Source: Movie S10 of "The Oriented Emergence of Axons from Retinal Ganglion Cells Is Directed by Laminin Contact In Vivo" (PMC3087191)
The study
The authors use time-lapse imaging of RGCs in culture and in living zebrafish embryos to ask whether cues inside or outside the cell set where the axon comes out. One candidate is Laminin 1 (Lam1), a protein of the basal lamina.

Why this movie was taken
It belongs to the bead implantation experiments. ath5:GAP-GFP transgenic embryos, whose RGCs carry GFP (green), were injected with lamα1 morpholino to remove endogenous Lam1. At about 24 hpf, 6 µm polystyrene beads coated with Lam1 were implanted into the retina; live confocal imaging began at about 35 hpf. The beads also show in the green channel, as round objects. Single panel, 3D reconstruction. In the first frame, beads or bead clumps are circled in white and numbered 1, 2 and 3, and lines mark the apical and basal sides of the retina. The red clock reads hr:min:s:ms and runs to about 14 h 13 min. The arrows are X and Y axes; no scale bar.

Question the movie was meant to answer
Do Lam1-coated beads affect nearby RGCs and their axons in a retina lacking its own Lam1, and if so, how?

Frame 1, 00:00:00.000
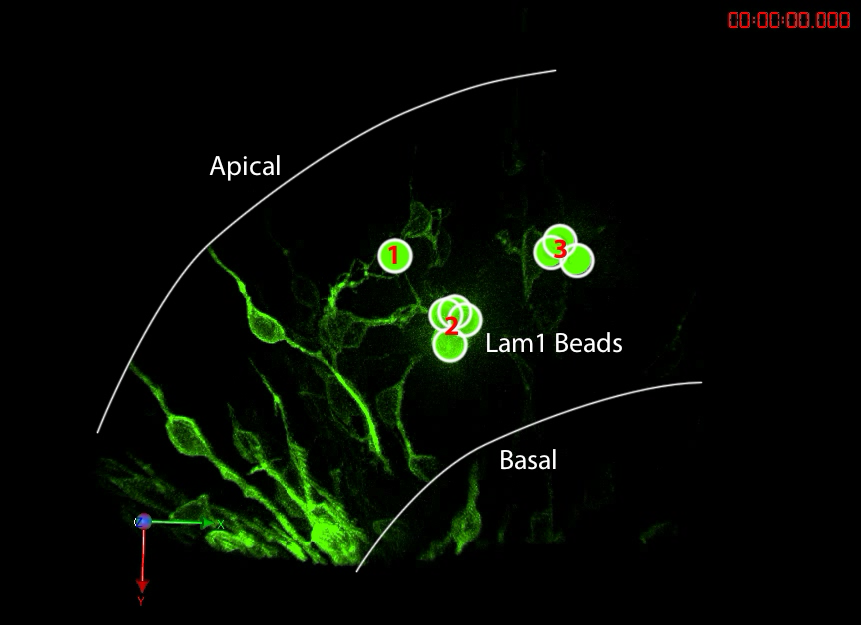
Newborn retinal ganglion cells (RGCs) normally span the retinal neuroepithelium, with one process toward the apical surface and one toward the basal lamina. From other zebrafish work, the RGC withdraws its apical process and grows its axon from the basal side, along the Lam1-rich inner surface toward the optic nerve head. The ath5 promoter marks these cells and their close relatives, and GAP-GFP sits in the membrane, so fine neurites are outlined. Because the morpholino targets endogenous Lam1, the beads offer it at ectopic spots, testing whether contact with it is enough to direct where an axon emerges.

About 11 h after implantation, many cells away from the beads still have the bipolar form, with a spindle-shaped soma between apical and basal processes, so basic apicobasal organisation survives in these cells. One RGC deeper than bead 1 looks different: it carries a branched process reaching toward bead 1 and another whose fine tips end beside clump 2. Below that clump, another cell keeps a basal process that splits near the basal surface. Neurites therefore already lie close to Lam1, but a single frame cannot show whether they were attracted there, merely exploring, or destined to become axons; overlap in the 3D projection could also mimic contact.

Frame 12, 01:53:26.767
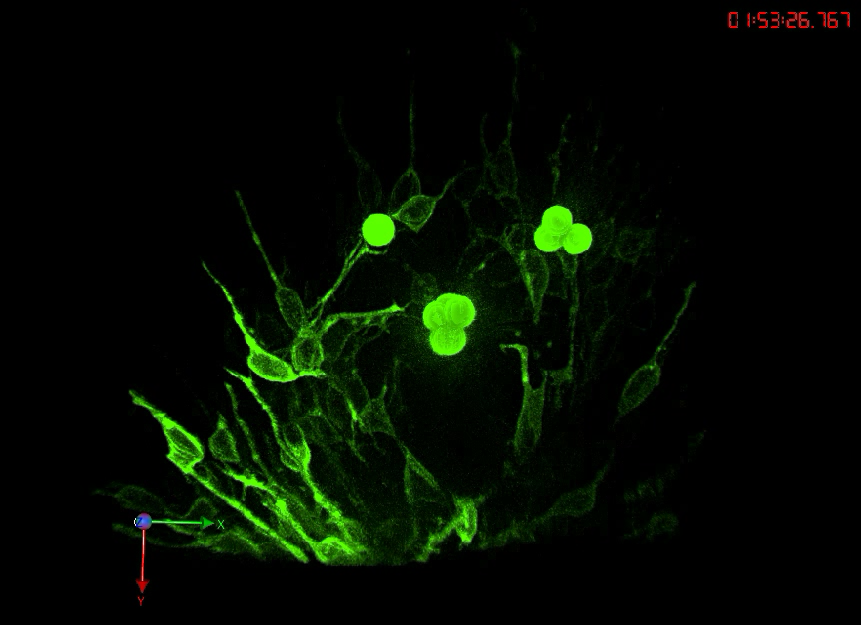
Neurites near bead 1 have changed from branched exploration to what looks like stable contact. The tufted process stopped short of the bead at first, became a thick shaft reaching it by about 32 min, and is now two thin, straight strands that still end there although the bead has shifted slightly. Integrin-type adhesion to Lam1 could hold such tips and favour persistent growth, though axon identity is unproven and the strands may belong to more than one cell. Contact with clump 2 looks weaker: that process touched it early but now ends just short, with a blunt, growth-cone-like tip.

The bright bipolar neighbour kept its long basal process until about 1 h 33 min, then lost most of it within 20 min as its soma bent sideways. Probably its basal attachment failed without endogenous Lam1. Basal to clump 2, a soma fills the forked basal end of another cell within about 12 min, and the bright process linking it toward the clump is gone by about 32 min. That resembles the normal RGC sequence of basal soma translocation followed by apical detachment (PMC1636330). More cells, including those around clump 3, now show GFP, consistent with continuing ath5 reporter expression.

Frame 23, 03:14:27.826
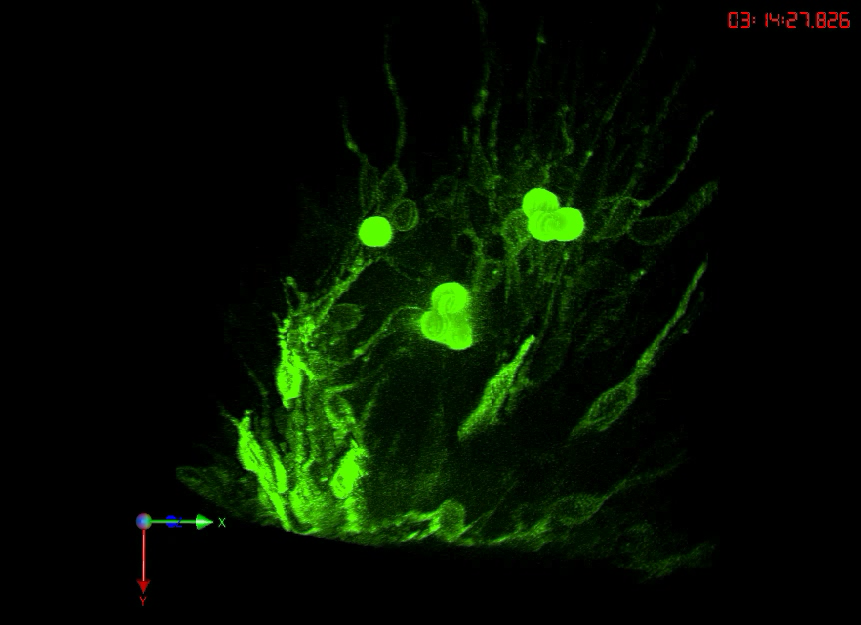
The RGC neurites beside clump 2 turn over while contact with its Lam1 beads persists. The thick process that had stalled there splayed and wavered until about 2 h 24 min and touched the clump by about 2 h 34 min, but its bright outer half had drawn back 10 min later. A dim, wedge-shaped cell beneath it still reached the clump at about 2 h 54 min. By 3 h 04 min the shaft is gone, an oval soma lies in its place, and a separate slender neurite, first seen beneath it, curves round that soma to the clump's edge. One growth cone therefore let go while another neurite took hold, perhaps through integrins. With the reconstruction now rotated at a fixed time point, that neurite still ends on clump 2 and the neurite bundle still runs to bead 1, so chance overlap is less likely, though axon identity remains unproven. The bright spindle-shaped cell basal to clump 2 is seen to lie clear of it, so not every nearby RGC makes contact.

The bipolar neighbour that lost its basal process put out a short, branched one sideways toward the bead-contacting cell, without visibly regaining the basal surface. Around clump 3, more cells and apical processes show GFP as the reporter accumulates.

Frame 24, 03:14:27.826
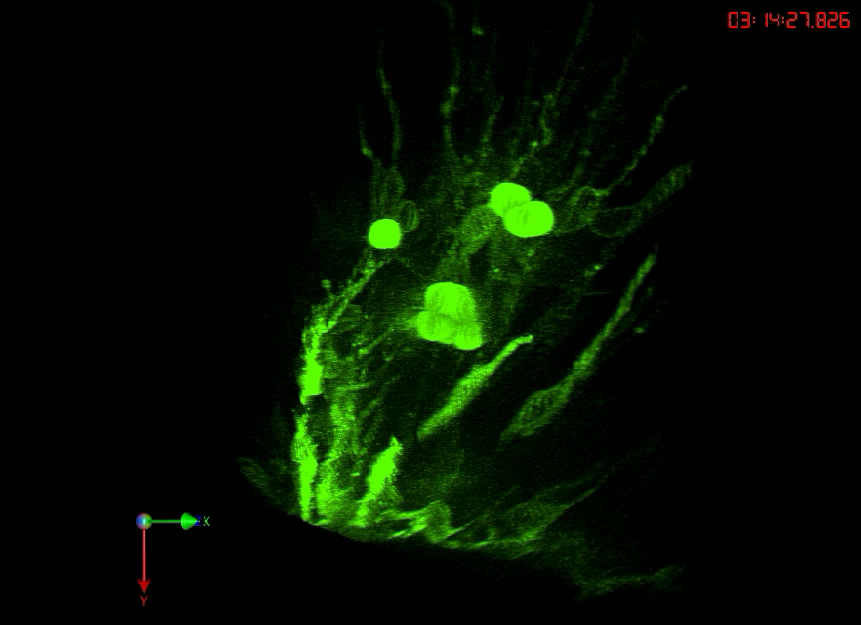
The retina has not moved on: the clock is stopped and the reconstruction is only turning, so this interval tests the contacts rather than showing growth. From this angle the curved RGC neurite still points straight at the near side of clump 2, but its last stretch is lost in the beads' glare, which could hide a gap of a micrometre or so. The bundle still reaches the basal face of bead 1, where it frays into finer strands, so real contact with Lam1 there is more likely.

A faint thread that leaves the bundle's end and runs toward clump 2 continues the edge of a dim soma outline just basal to bead 1 in the preceding views. It is therefore probably that cell's membrane or tapering process rather than a neurite from the bundle. If so, at least one soma, and not only neurite tips, lies beside this bead. The bright spindle-shaped cell basal to clump 2 again lies clear of it, with its apicobasal form intact.

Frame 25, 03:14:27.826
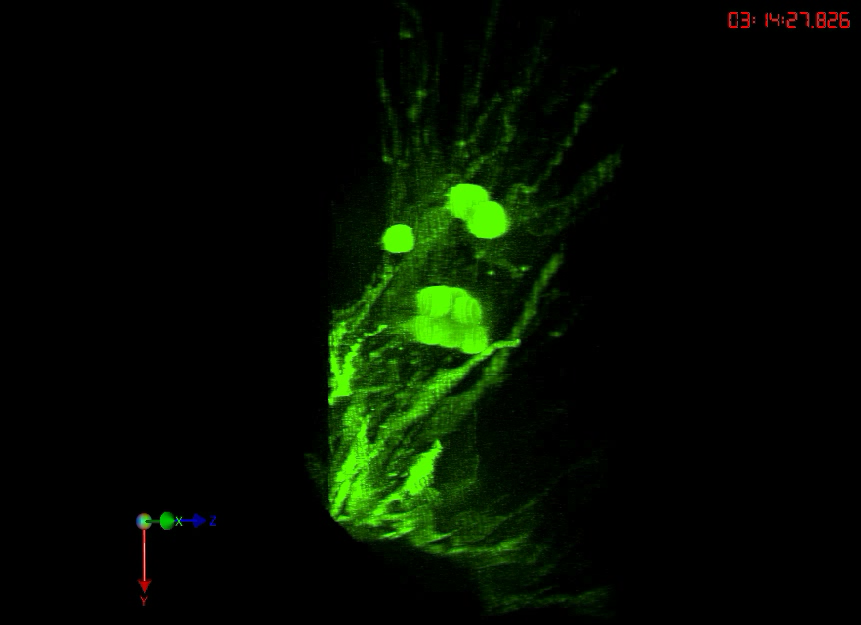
The retina is still held at one time point, so no growth occurs here; turning the reconstruction toward a side view separates real neighbours from chance overlap. The bright bipolar cell basal to clump 2 now appears to cross the clump, with its apical tip projecting past it, yet it lay clear in the previous view. It therefore keeps its apicobasal form without touching those Lam1 beads.

The RGC neurites near bead 1 still converge on its basal side, supporting close association, though the last stretch is faint. Contact at clump 2 now looks less secure than I said: the bright part of the neurite stops short, and only a dim bridge spans the gap. That bridge could be a thin filopodium-like extension holding Lam1, or axial blur from the beads. The bundle's cells also lie against the edge of the imaged volume, so their somata and other processes may be cut off, leaving axon identity unresolved.

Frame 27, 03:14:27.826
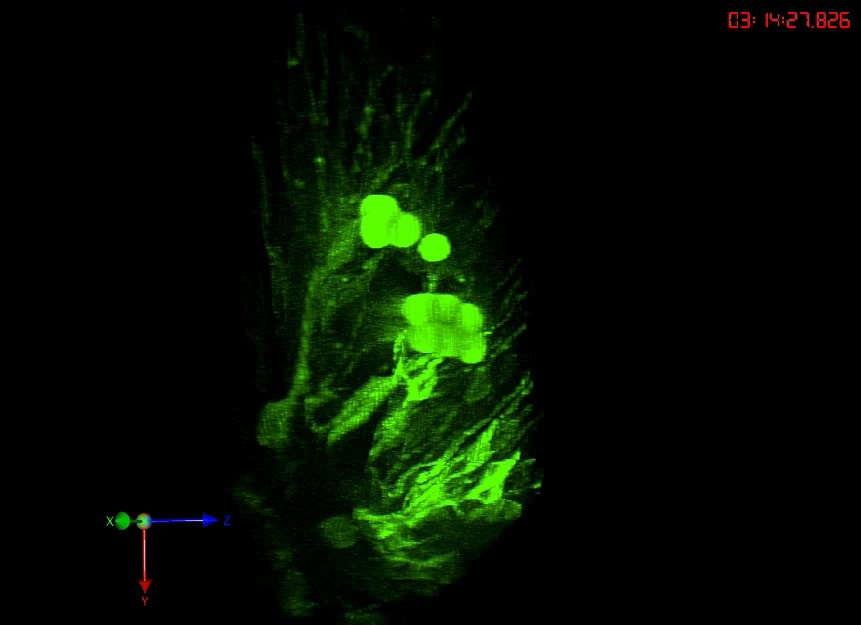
The retina is still held at one time point, so no cell moves or grows here; turning through and past the side view tests which neurites really reach Lam1. The bundle toward bead 1 holds up best: in the side view it continues to the bead's basal face, and now a short stretch reappears between clump 2 and bead 1, pointing at the bead. That fits adhesion, though the signal cannot show it.

Contact at clump 2 remains doubtful. The branched tips of the bright RGC now overlap the clump's basal edge, but they stop short of it in the side view, so this overlap is probably projection.

A dimmer cell is now easier to follow, with a rounded soma and a long apical process running toward clump 3. It keeps apicobasal polarity despite the morpholino, but one overlapping view cannot establish contact with those beads.

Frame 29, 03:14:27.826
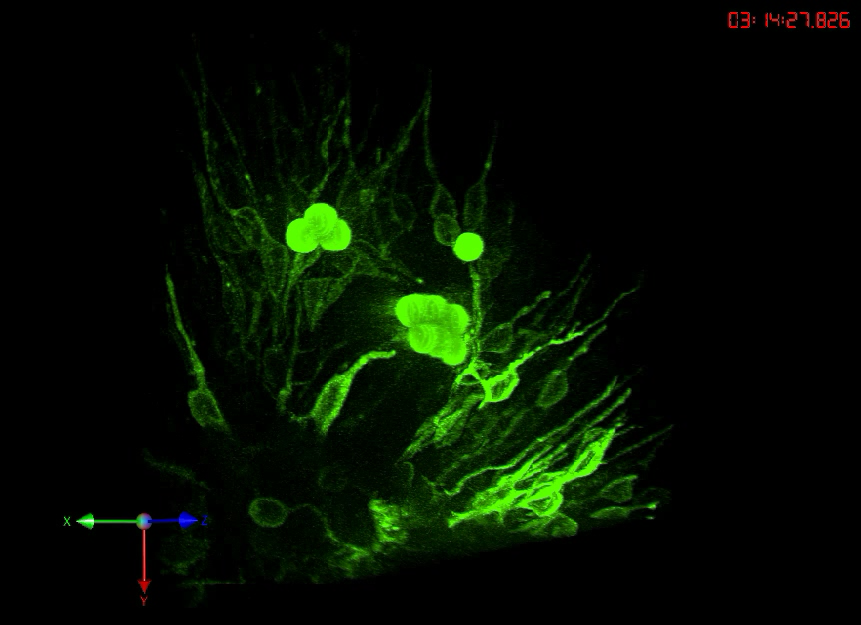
The retina is still held at one time point, so nothing grows here, but turning back toward a face-on view sorts contact from overlap. The neurite bundle passes the test: two slender strands run from the cells basal to clump 2, past its side, and end on the basal face of bead 1. That fits stable adhesion to Lam1, probably through integrins, though the signal shows only membrane.

At clump 2 this view decides little, because the curved neurite is hidden against the clump and the bundle's cells. The bent tip now pointing at the clump belongs to the bright spindle-shaped cell basal to it; that tip overlapped the beads earlier in the turn but ends clearly short here, so it is not touching Lam1. The dimmer cell's apical process lies well away from clump 3, so their overlap was projection.

Near the basal surface, a rounded cell without a visible apical process sends out one long, wavy neurite toward a bright patch of membrane. It is probably an axon joining others, perhaps at the optic nerve head, with no bead nearby.

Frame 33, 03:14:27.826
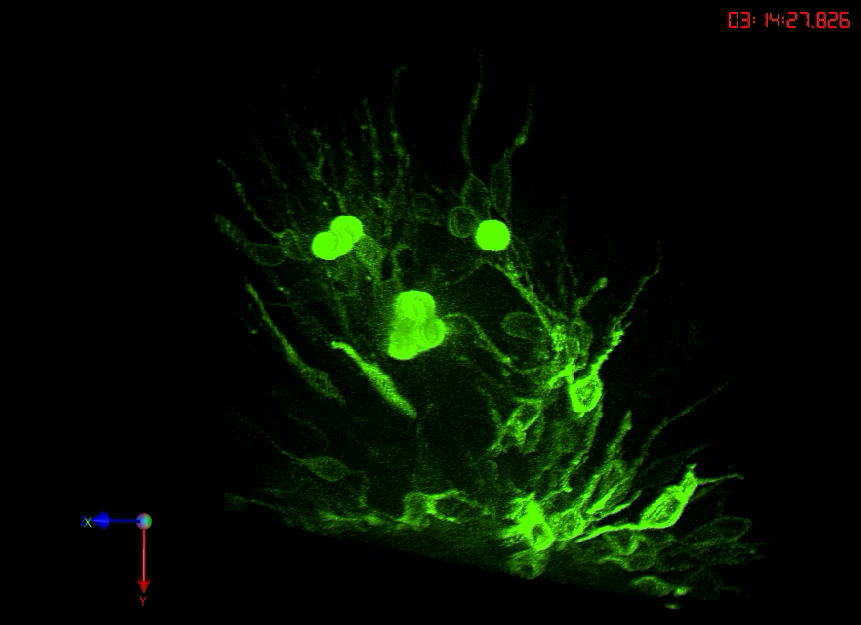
The retina is still held at one time point, so nothing grows. Turning it brings a slender neurite out from beside clump 2, and its curved shaft stays joined to the clump's edge in successive views while its other end runs back among the cells that feed bead 1. The bright spindle-shaped cell basal to clump 2 is clearly separate from it, and its tip now points away from the beads.

Neighbouring cells therefore send separate neurites to two Lam1 sources, one to clump 2 and a bundle to the basal side of bead 1, where the last stretch is dim. Lam1 probably holds both through integrin-type adhesion, but whether one cell supplies both, and whether either is an axon, is unresolved.

Near the basal surface, the bright patch now looks like a cell with branching processes, weakening my optic nerve head guess. The rounded cell that sends its neurite there shows an apical process in these views, so it is bipolar after all. Neurites there run along the basal surface, as RGC axons normally do.

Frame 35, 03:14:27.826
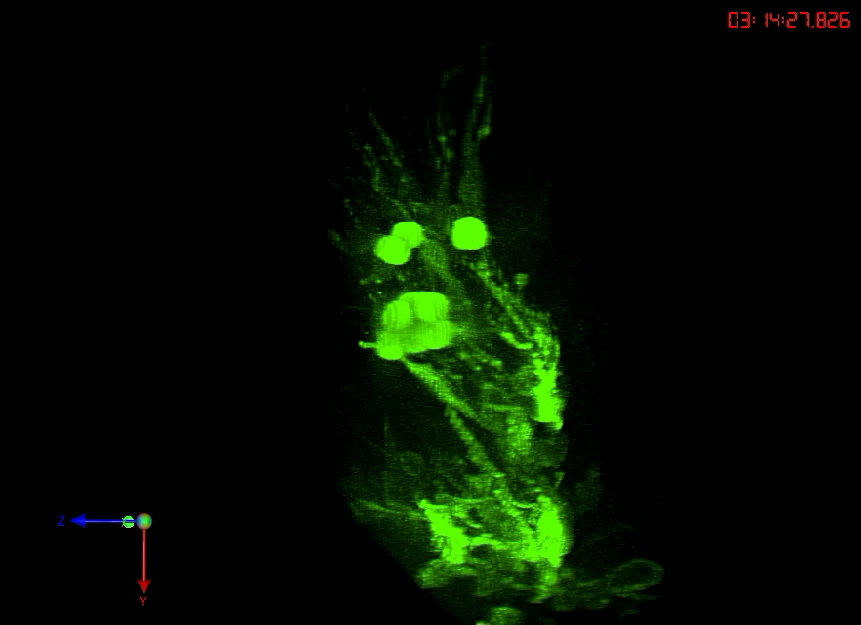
The retina is still held at one time point, so nothing grows. Seen nearly along its thin dimension, the bundle gives the strongest evidence so far for association with Lam1: it leaves cells near one edge of the imaged volume and slants through depth as well as apically, ending at or just short of bead 1's basal face. A chance overlap should have separated in this view. Integrin-type adhesion would explain it, but a still volume cannot tell attraction from capture of a wandering tip.

The curved neurite to clump 2 is less certain. Its shaft fades into the clump's glare and then breaks into faint patches, so contact is neither confirmed nor excluded.

The bright bipolar cell again crosses clump 2 with its tip projecting beyond, a line-of-sight overlap given its clear separation earlier. Apical processes above the beads still point apically, so polarity persists in those cells despite the morpholino.

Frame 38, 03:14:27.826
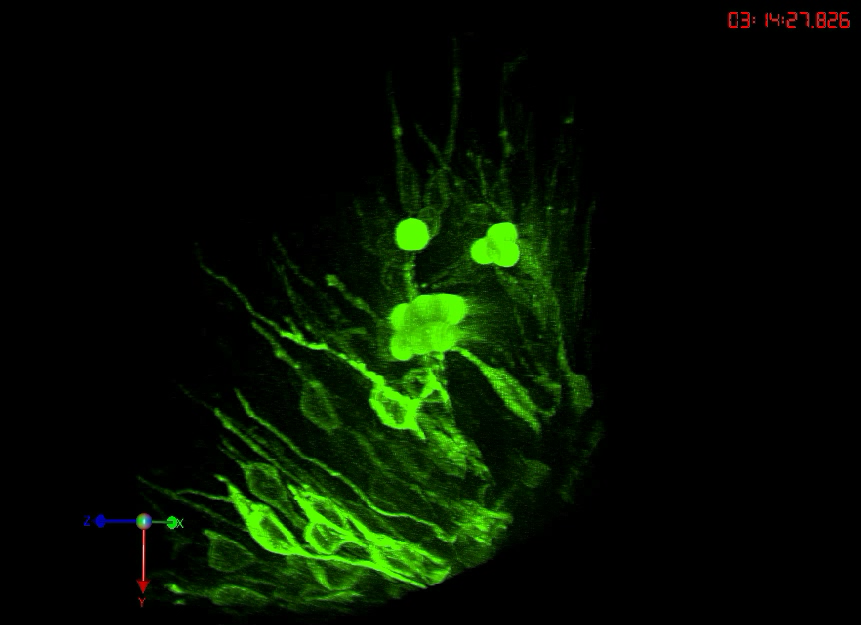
The retina is still held at one time point, so nothing grows. Turning it back toward face-on separates cells that overlapped edge-on. The bright neighbour of the bead 1 bundle, which lost its basal process earlier, seems to cross clump 2 midway through the turn. Its long process then runs apically, clear of those beads, while short branches reach a rounded neighbour, so it keeps apical polarity without contacting them.

The spindle-shaped cell on the other side tapers to a tip that overlaps the clump's basal edge in these views. In the face-on view of this same time point that tip lay about 8 µm away, more than a bead diameter, so the overlap is projection and it does not touch Lam1. A neurite reappears between clump 2 and bead 1, ending at bead 1's basal face, consistent with integrin-type adhesion.

Farther from the beads, a group of cells sends long processes apically and gathers its basal ends near the basal surface, beside but separate from the bright basal patch. Apicobasal order there survives the morpholino.

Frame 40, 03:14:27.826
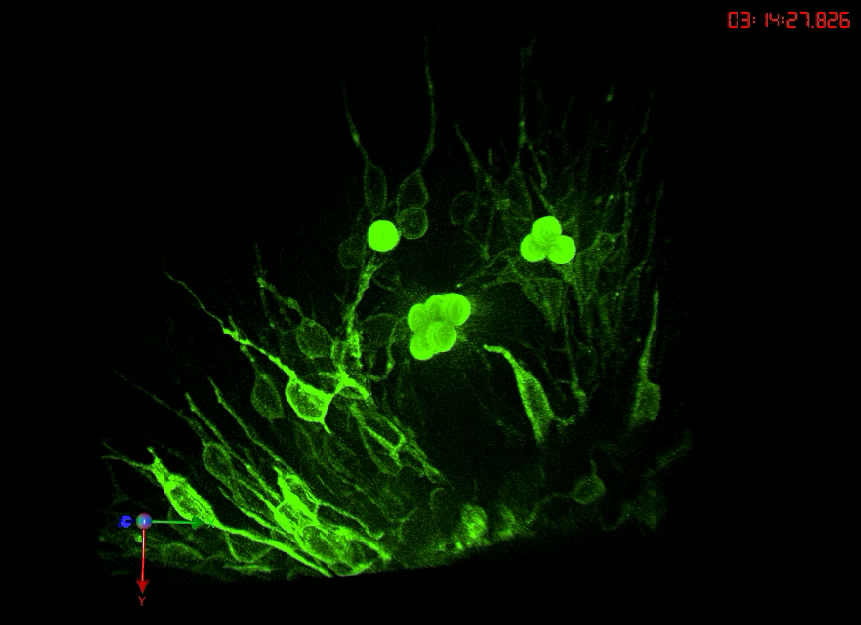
The retina is still held at one time point, so nothing grows; the turn toward face-on shows which neurites have Lam1 within reach. The bundle passes again: its slender strands rise from cells beside the bright neighbour and stay aligned with bead 1's basal face as clump 2 swings clear. That fits lasting integrin-type adhesion, though the signal shows only membrane.

The spindle-shaped cell's blunt tip, which overlapped clump 2 earlier in the turn, now ends clearly short, as expected of projection. On the opposite side, the thin neurite curves up from near the bundle's base, past an oval soma, to clump 2's near edge. It reached that edge in the face-on views too, so contact holds across a range of angles; in the side views bead glare hides its end, and a micrometre-scale gap remains possible.

The bright neighbour, with a long apical process, short basal stub and sideways branches, is probably the cell that lost its basal process earlier. Apical polarity thus seems to outlast basal attachment.

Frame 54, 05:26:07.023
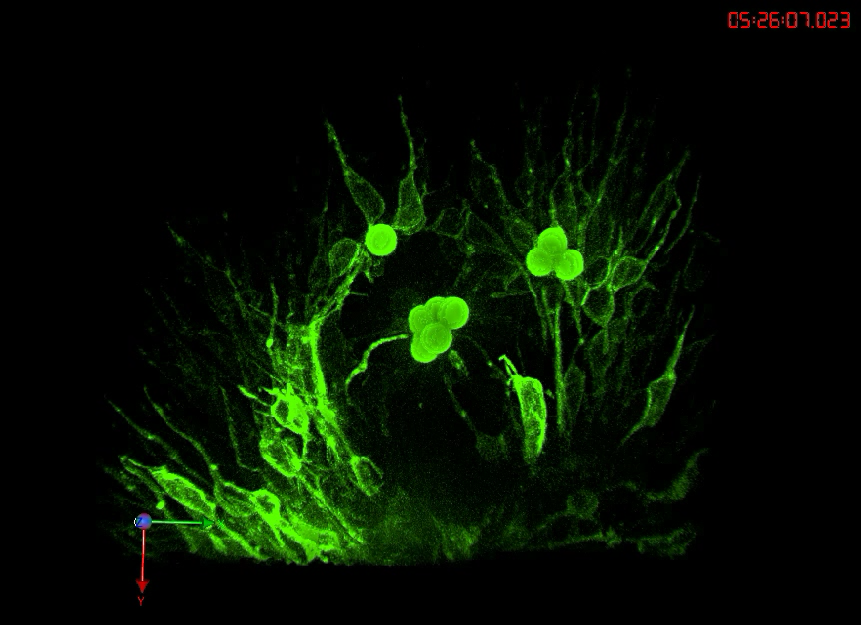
Time runs again, and contact with Lam1 at clump 2 now looks sustained. The thin neurite still met the clump's near edge at 3 h 24 min, straightened by 3 h 55 min, and was still there at the end despite a brief gap near 5 h 06 min. Its base seemed to join the bright neighbour's sideways branch around 4 h, but later fades, so its parent cell is unproven. On the clump's basal side, a very fine thread points at the beads throughout, and by about 4 h 45 min a dim soma appears at its far end. The bundle to bead 1 also holds and becomes a thicker, brighter shaft, probably as neurites join or membrane GFP accumulates.

The bright neighbour gradually lost its long apical process and now bristles with short projections, so the apical polarity I noted was temporary. RGCs in culture put out several neurites that alternately grow and retract (PMC1636330); here, lost basal attachment may permit similar exploration. The spindle-shaped cell replaced its tapered process with short, shifting bright branches that still miss clump 2. From about 5 h 06 min, however, a faint thread arcs from the clump's edge toward those branches.

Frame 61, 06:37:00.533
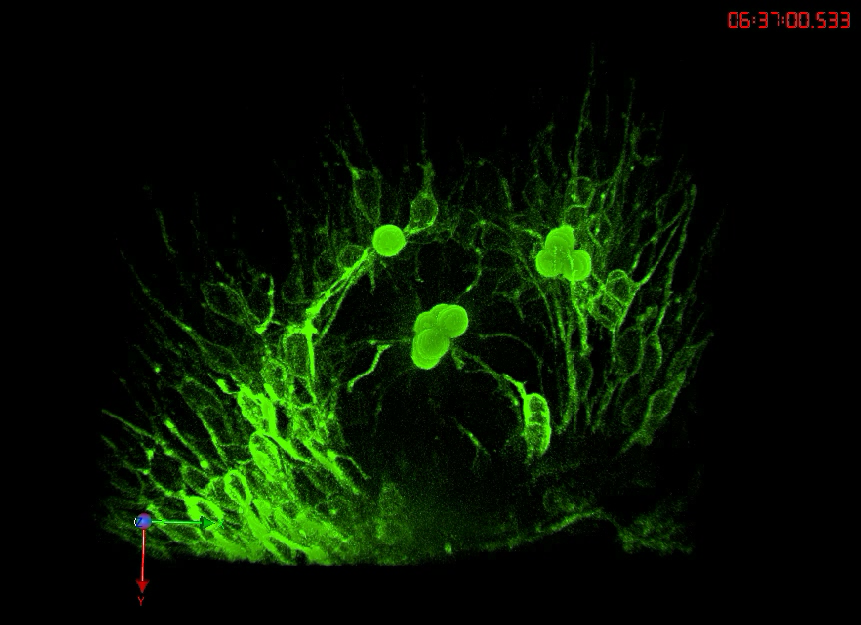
The RGCs keep reworking their links to Lam1, with two contacts thinning while another forms. Basal to clump 2, the faint thread arcing from the beads brightens and meets the spindle-shaped cell by about 5 h 46 min, and by about 6 h 06 min the cell tapers smoothly into it. That link is still there at the end, so one of its processes has probably reached Lam1, though overlap remains possible. The dim cell beside it loses ground instead: its thread ends short of the clump by about 5 h 36 min and then draws farther back. The neurite on the clump's opposite side met the beads until about 5 h 46 min, but its bright stretch then drew short, leaving only a faint strand to the clump. Tension or weaker adhesion could explain this.

The bundle still reaches bead 1, now fanning into several strands from a bright junction, so that attachment seems most stable. An RGC just apical to bead 1 also appears linked to it by a short process.

The bristling neighbour has elongated again, with a blunt apical-side process and an oblique basal one, so its loss of bipolar form was at least partly reversible.

